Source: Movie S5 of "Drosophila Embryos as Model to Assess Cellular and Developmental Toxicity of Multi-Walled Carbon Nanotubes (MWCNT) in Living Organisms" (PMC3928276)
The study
The authors inject carbon nanotubes, or the liquid used to carry them, into early living Drosophila embryos and follow nuclei, cells and tissues to test for toxicity.

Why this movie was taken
It is the solvent control, with 10% DMSO in water and no nanotubes. The liquid was injected into the syncytial blastoderm, when nuclei share one cytoplasm; the caption calls the right side the injected side. All nuclei carry YFP-tagged histone, which marks chromosomes (green; GAL4 V2h/UAS-YFP::HistoneH2). Single panel, live confocal imaging, at most three z-levels covering 2 µm per time point. Recording starts 15 min after injection, one frame every 30 s. The caption says 2 h are covered, but the file's 166 frames would give about 83 min at that interval, so total duration is unsure. No clock is printed. Scale bar 10 µm.

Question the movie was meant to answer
How do the nuclei behave over time after solvent injection, and does the injected side differ from the other side?

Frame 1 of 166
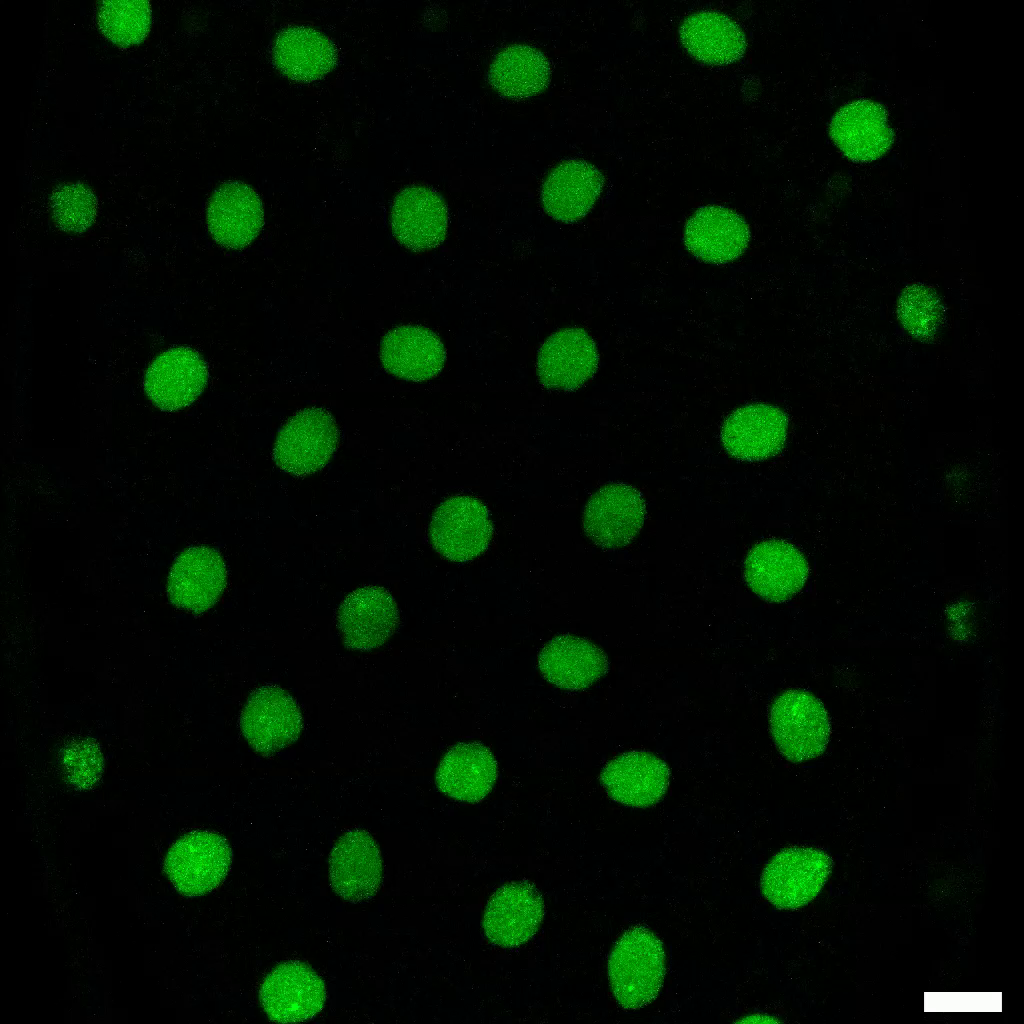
This is the surface of an early fly embryo at the syncytial blastoderm stage, when nuclei share one cytoplasm with no membranes between them. Each nucleus sits beneath the plasma membrane in its own island of cytoplasm, organised by centrosomes, microtubules and an actin cap. In normal embryos, maternally supplied proteins drive rapid, nearly synchronous divisions, often sweeping across the surface as waves, through cycle 13; the cycles lengthen, and membranes then enclose the nuclei in cycle 14. YFP-histone reports chromatin, so it should show condensation, segregation and any nuclei that fail and sink inward. The experiment asks whether 10% DMSO, or the injection wound itself, disturbs this rhythm, especially on the injected side.

At this first time point, 15 minutes after injection, the nuclei are in interphase or perhaps earliest prophase: histone fills smooth, round to oval nuclei about 8 µm across, with no metaphase plates or separating chromosomes. The roughly 15–20 µm spacing suggests an early cortical cycle, probably 10 or 11. A few nuclei toward one end of the field contain brighter chromatin spots, possibly heterochromatin or the start of condensation. Nuclei on both sides look intact and similarly spaced; the dim, grainy ones at the margins are probably cut tangentially where the embryo curves away.

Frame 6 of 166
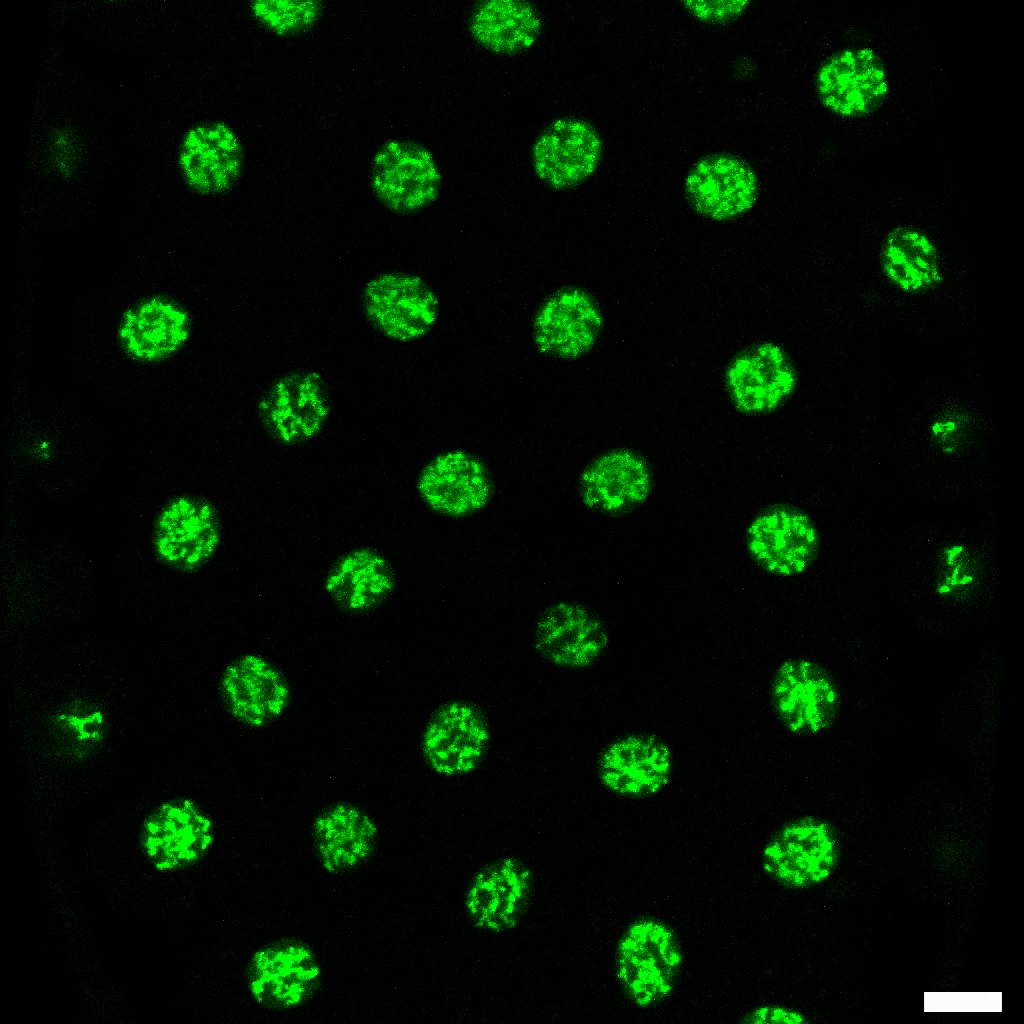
The nuclei have entered prophase nearly in step. Over about 2 min, histone-YFP changes from an even fill to a few bright foci, then to coarse threads separated by dark gaps, as chromosomes compact. Rising Cdk1–cyclin B activity, which recruits condensin in other systems, probably drives this. The nuclei also become rounder and slightly larger. Faint histone signal still fills a rounded outline around the threads, so the envelopes are probably largely intact, and no metaphase plates have formed.

The bright spots at the start now look more like early condensation than static heterochromatin. Nuclei at both lateral margins already show thick clumps, so they may be slightly ahead, not just tangentially cut as I suggested. The injected side shows no delay.

Neighbouring nuclei also move together, by up to about 5–7 µm at one end and much less at the other, then slow. This suggests cortical or cytoplasmic flow stretching the array, although embryo movement may contribute.

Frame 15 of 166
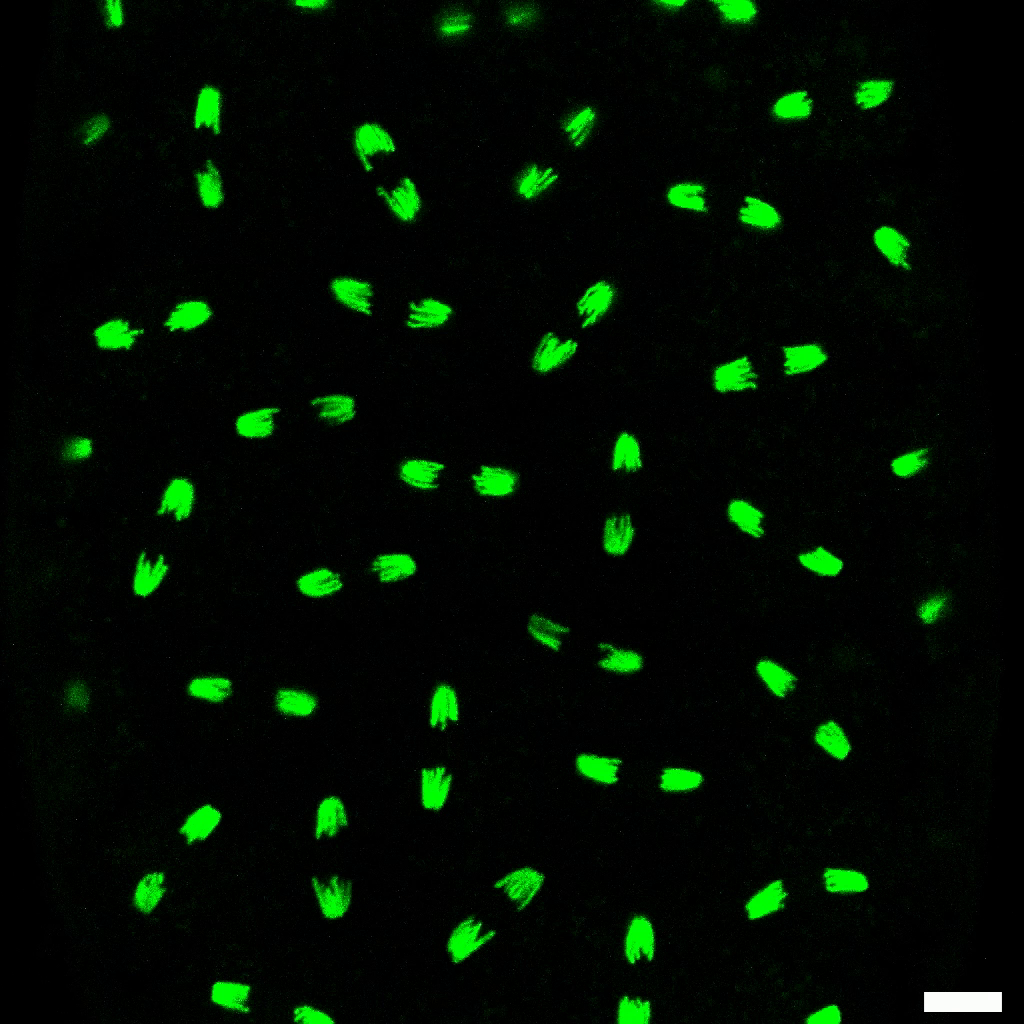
The nuclei have completed metaphase and are now in anaphase together, doubling the chromosome sets without membranes between them. Within about 1.5 min, the condensed threads gather into compact plates and the faint histone haze around them disappears, as expected once the envelope opens and unbound histone disperses. The plates then hold for roughly 2 min, probably while kinetochores attach to microtubules and checkpoint signalling restrains APC/C.

Release is abrupt: within a minute, sister sets move 8–11 µm apart, with arms trailing toward the former plate. Separase has presumably cut cohesin, and motors and shortening microtubules pull the centromeres poleward. Most spindles must lie parallel to the surface, since both daughters stay in the thin imaged layer.

Sisters are slightly closer in the upper-central nuclei, which also condensed later, supporting the small timing lag from margins to centre. No clear chromatin bridges or arrested plates appear on either side, so injection has not visibly impaired this division.

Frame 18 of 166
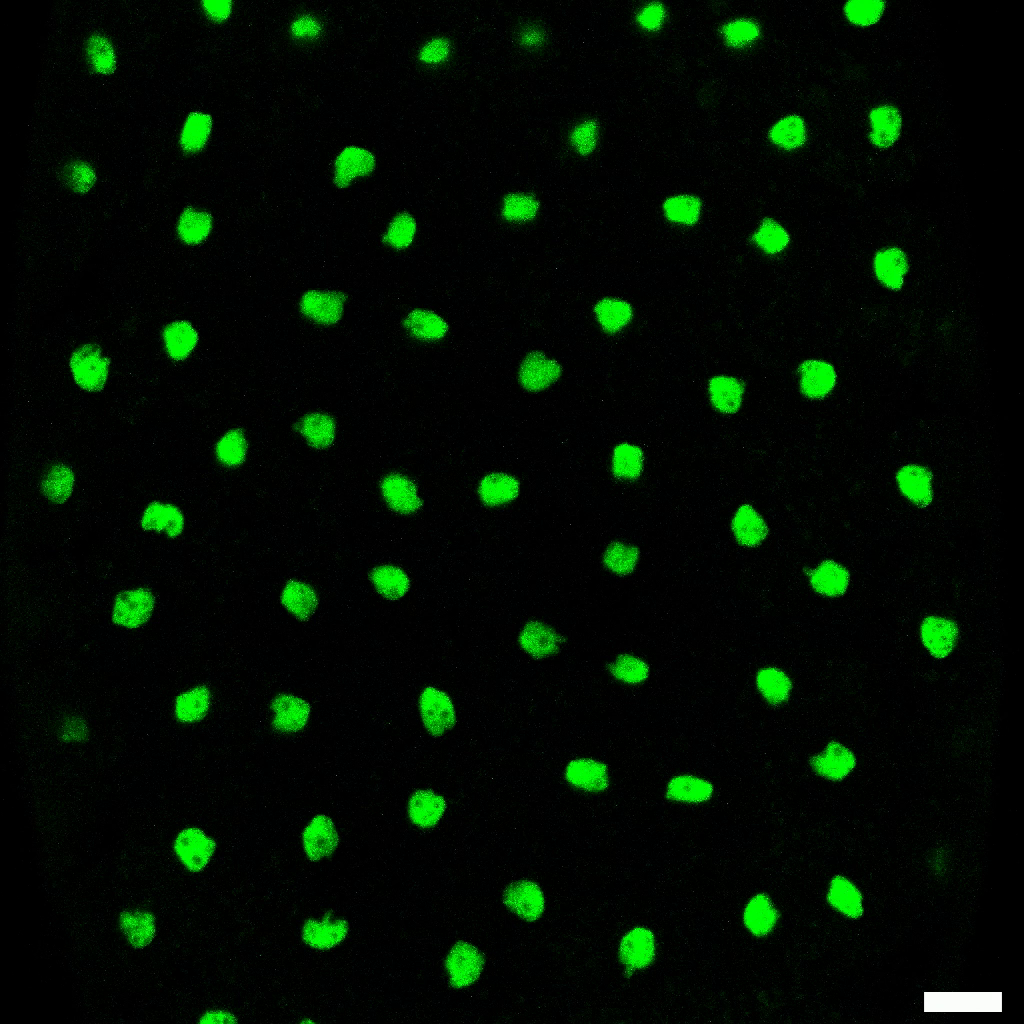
The nuclei have passed through late anaphase into telophase, and the new daughters are starting to reform interphase nuclei. Sister sets spread farther, from about 8–11 to about 11–13 µm, probably through spindle elongation and pulling by astral microtubules. The trailing arms draw in, so each set becomes a compact, blunt mass, then a rounder nucleus. Falling Cdk1 activity and phosphatases probably drive this, with envelope membrane closing around the chromatin, though no envelope marker is present. All this takes about 1 min, and most of the spreading comes in its first half.

Dark gaps now open inside many nuclei, consistent with early decondensation and swelling. Some keep notches or small nubs facing their sister, probably the last arms to be incorporated; no continuous bridges are visible. Marginal nuclei swell first while many central ones remain compact, so the earlier timing lag persists through mitotic exit. Both sides form paired daughters, with no clear failure on the injected side.

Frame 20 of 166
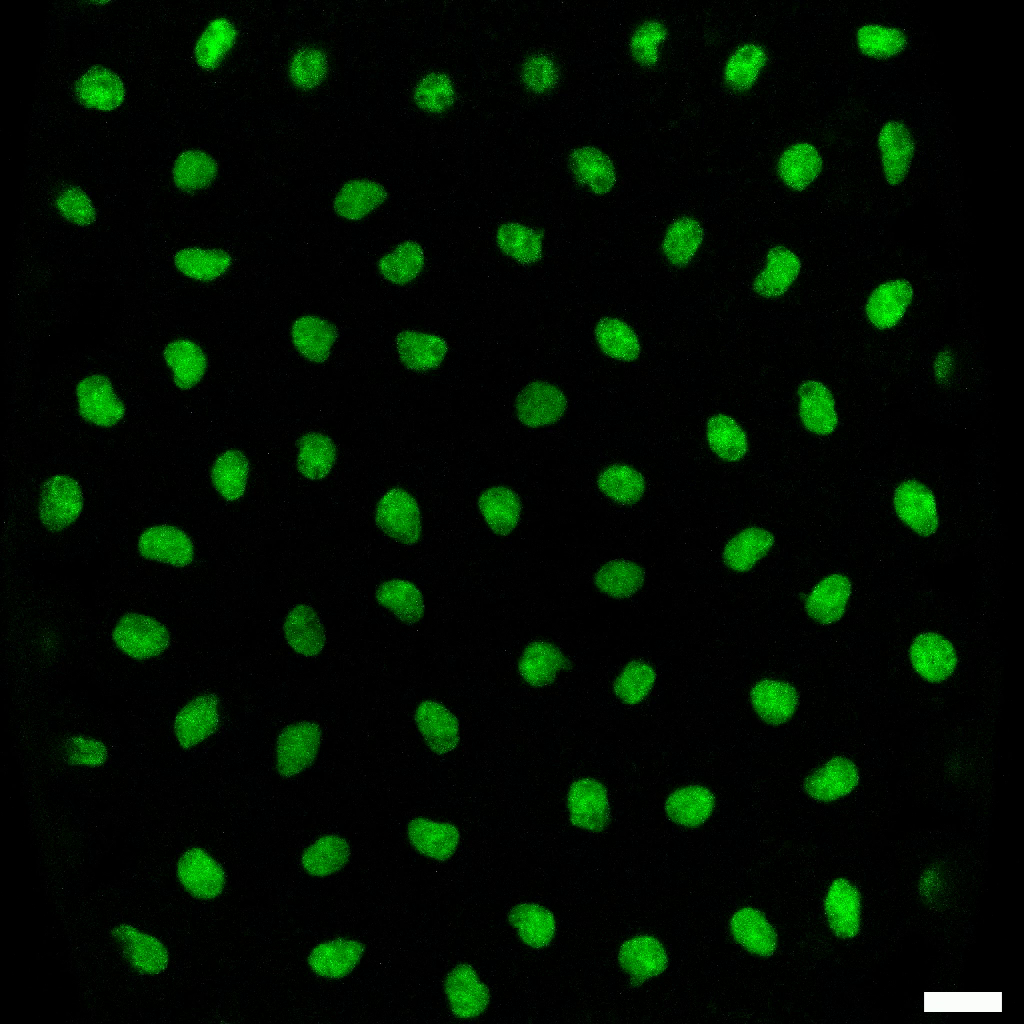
The daughter nuclei are rebuilding interphase nuclei: over about 1 min, compact telophase masses roughly 5 µm across swell into ovals about 6–7 µm long. Histone-YFP dims and evens out as chromatin decondenses into a larger volume, while internal gaps and notches largely fill. The swelling probably reflects nuclear import through newly assembled pores and fusion of chromosome lobes. In other syncytial embryos, DNA replication begins almost immediately because there is no G1; histone alone cannot show that here.

Some nuclei remain bean-shaped, and a few keep nubs, probably late-incorporated arms. Upper-central nuclei look lumpier, but other central nuclei are already smooth, so the margin-to-centre lag is now small and patchy. The injected side reforms comparably sized nuclei, with no obvious failure.

The whole array also moves along one direction, about 5 µm at one end and 2–3 µm at the other, consistent with post-mitotic cytoplasmic or cortical flow, although embryo drift may contribute.

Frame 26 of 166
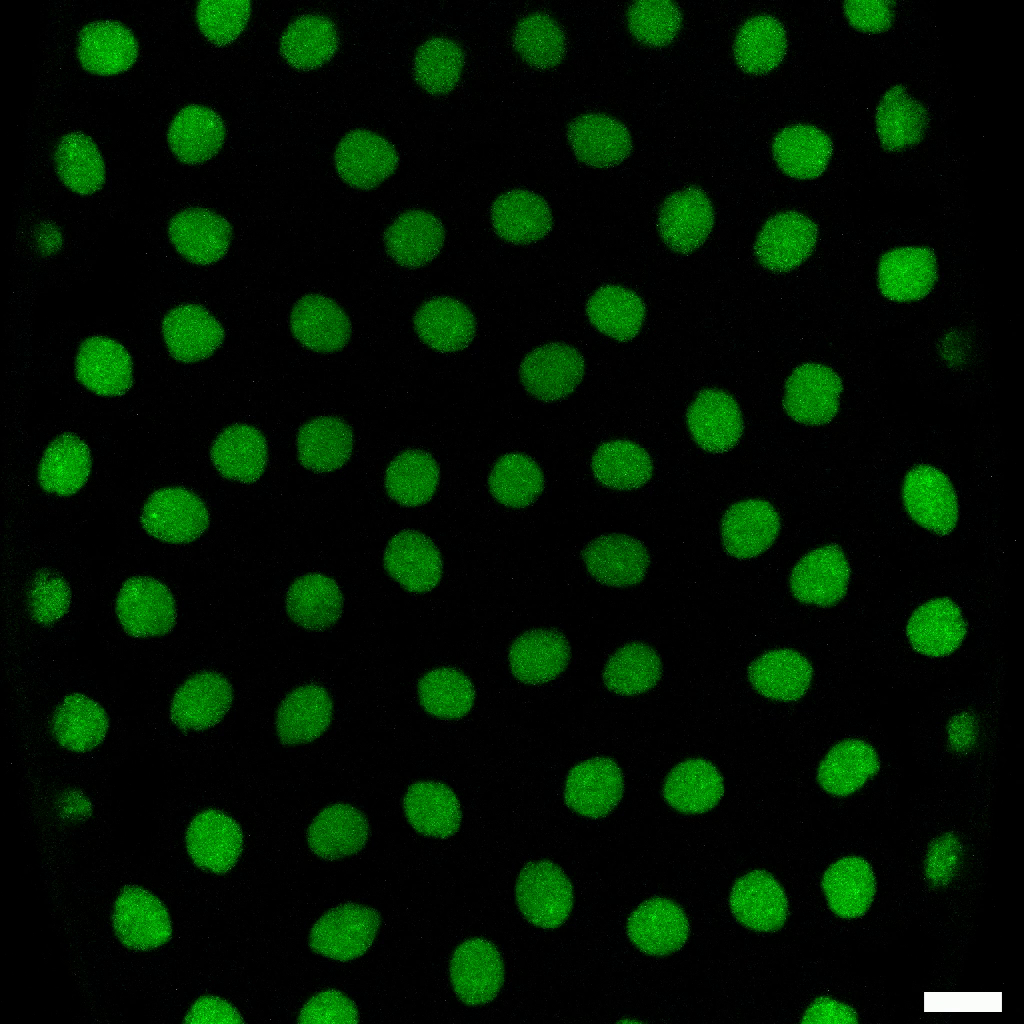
The daughter nuclei have completed their return to interphase, rounding and swelling from ovals about 6–7 µm long to spheres or broad ovals about 8 µm across in about 2.5 min. Most notches and nubs are gone within the first minute, when the swelling is also fastest, as expected if the last chromosome lobes merge and pore import fills the nucleus. Histone-YFP is smoother and dimmer, consistent with decondensed chromatin spread through a larger volume. DNA replication is probably under way, though histone cannot show it.

Some nuclei, especially at the margin opposite the injected side, now hold tiny bright foci. These could be compact heterochromatin or the first condensation; the coming minutes should distinguish them.

The array pauses for about 30 s, then drifts back by about 2–4 µm, opposite to the flow seen just after mitosis. This reversal fits a cortex stretched by division and now relaxing; in other syncytial embryos, nuclei likewise make collective movements along the long axis after anaphase, a 'breathing' of the whole array (PMC3813724). Embryo movement may contribute. Nuclei on the injected side swell comparably, with no visible loss.

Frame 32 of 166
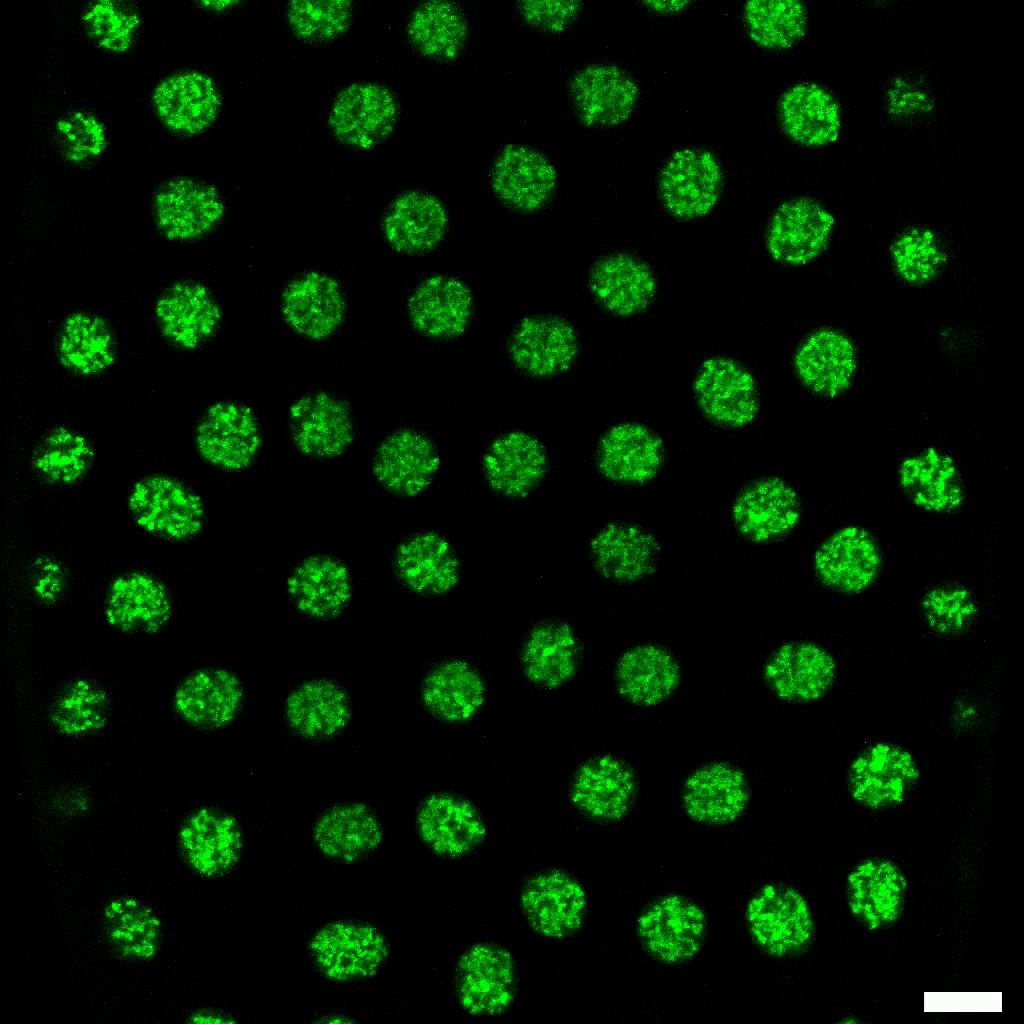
The nuclei have entered the next prophase after only a brief interphase, so this solvent-injected embryo keeps cycling. Sparse histone foci multiply slowly, then in about the last minute most nuclei turn coarsely granular as chromosomes compact. The few early foci therefore look mainly like the start of condensation, although some could be heterochromatin. Nuclei round up and grow slightly, to about 8 µm, with faint histone still around the granules, so most envelopes are probably largely intact.

Prophase recurs about 11 min after the last one, plausible for cycles 10–11; DNA replication has presumably finished, and Cdk1 is rising again. Both margins hold thicker clumps than the centre, repeating the earlier margin-to-centre lag, with no delay on the injected side.

The array also spreads: nuclei at one end move about 4–5 µm outward, others drift about 1 µm the opposite way, and several on the injected side move 2–3 µm outward. This divergence suggests cortical or cytoplasmic flow, beyond simple embryo drift.

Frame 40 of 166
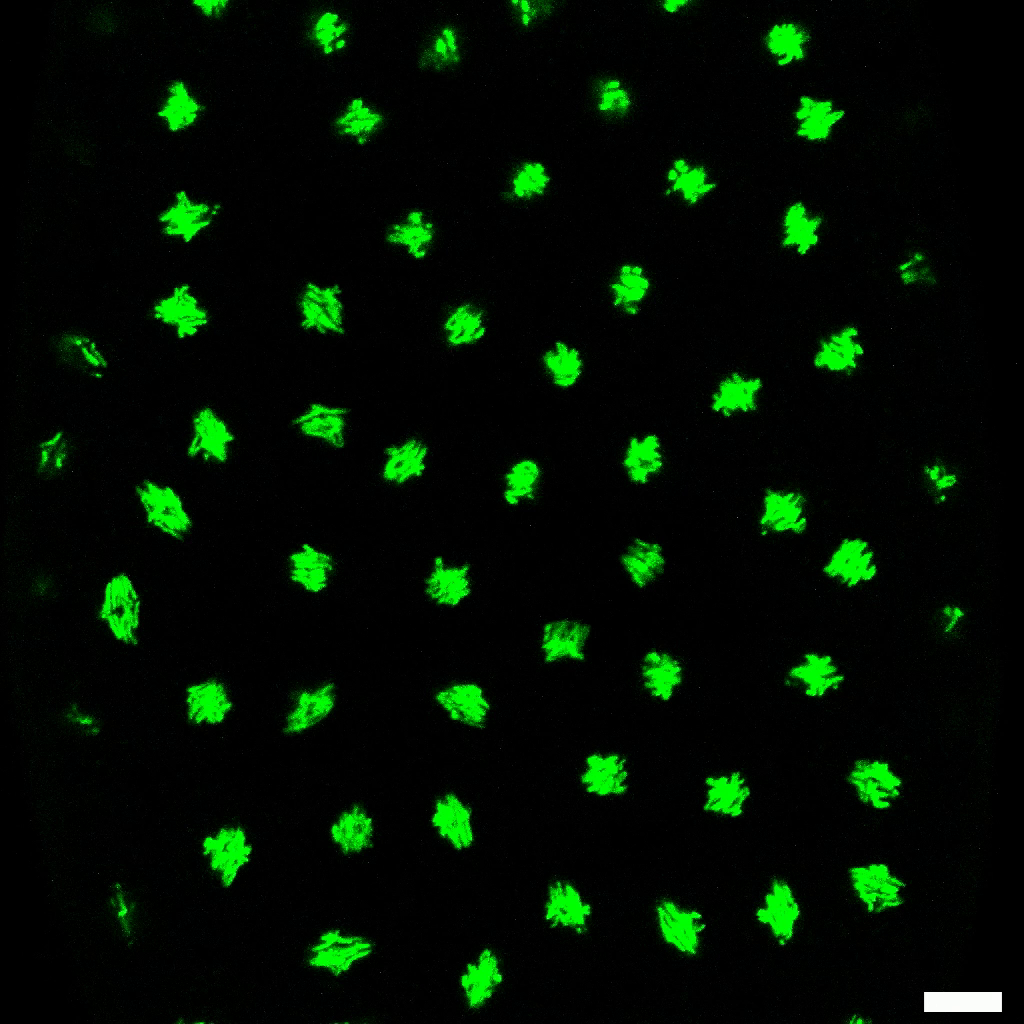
The nuclei have aligned their chromosomes, held at metaphase and just begun anaphase. Prophase granules resolve into tangled chromosomes within about 30 s, then gather into bars over the next minute as the surrounding histone haze disappears. This fits envelope opening and spindle microtubules capturing kinetochores. Most plates lie edge-on, so spindles again run parallel to the surface. The plates change little for about 2 min, then broaden across their width in the last 30 s: sisters are parting while their stretched arms still overlap, probably because APC/C has released separase.

Progress is slightly uneven. A nucleus near the margin opposite the injected side already has a central gap and spans about 9 µm, while upper-central nuclei remain compact. Injected-side nuclei also splay their chromatids, with no plate clearly arrested. Anaphase returns after roughly 11 min, matching the prophase interval and showing the cycle remains regular. Some marginal nuclei fade on both sides, probably because their condensed chromosomes lie below the thin imaged layer, though sinking cannot be excluded.

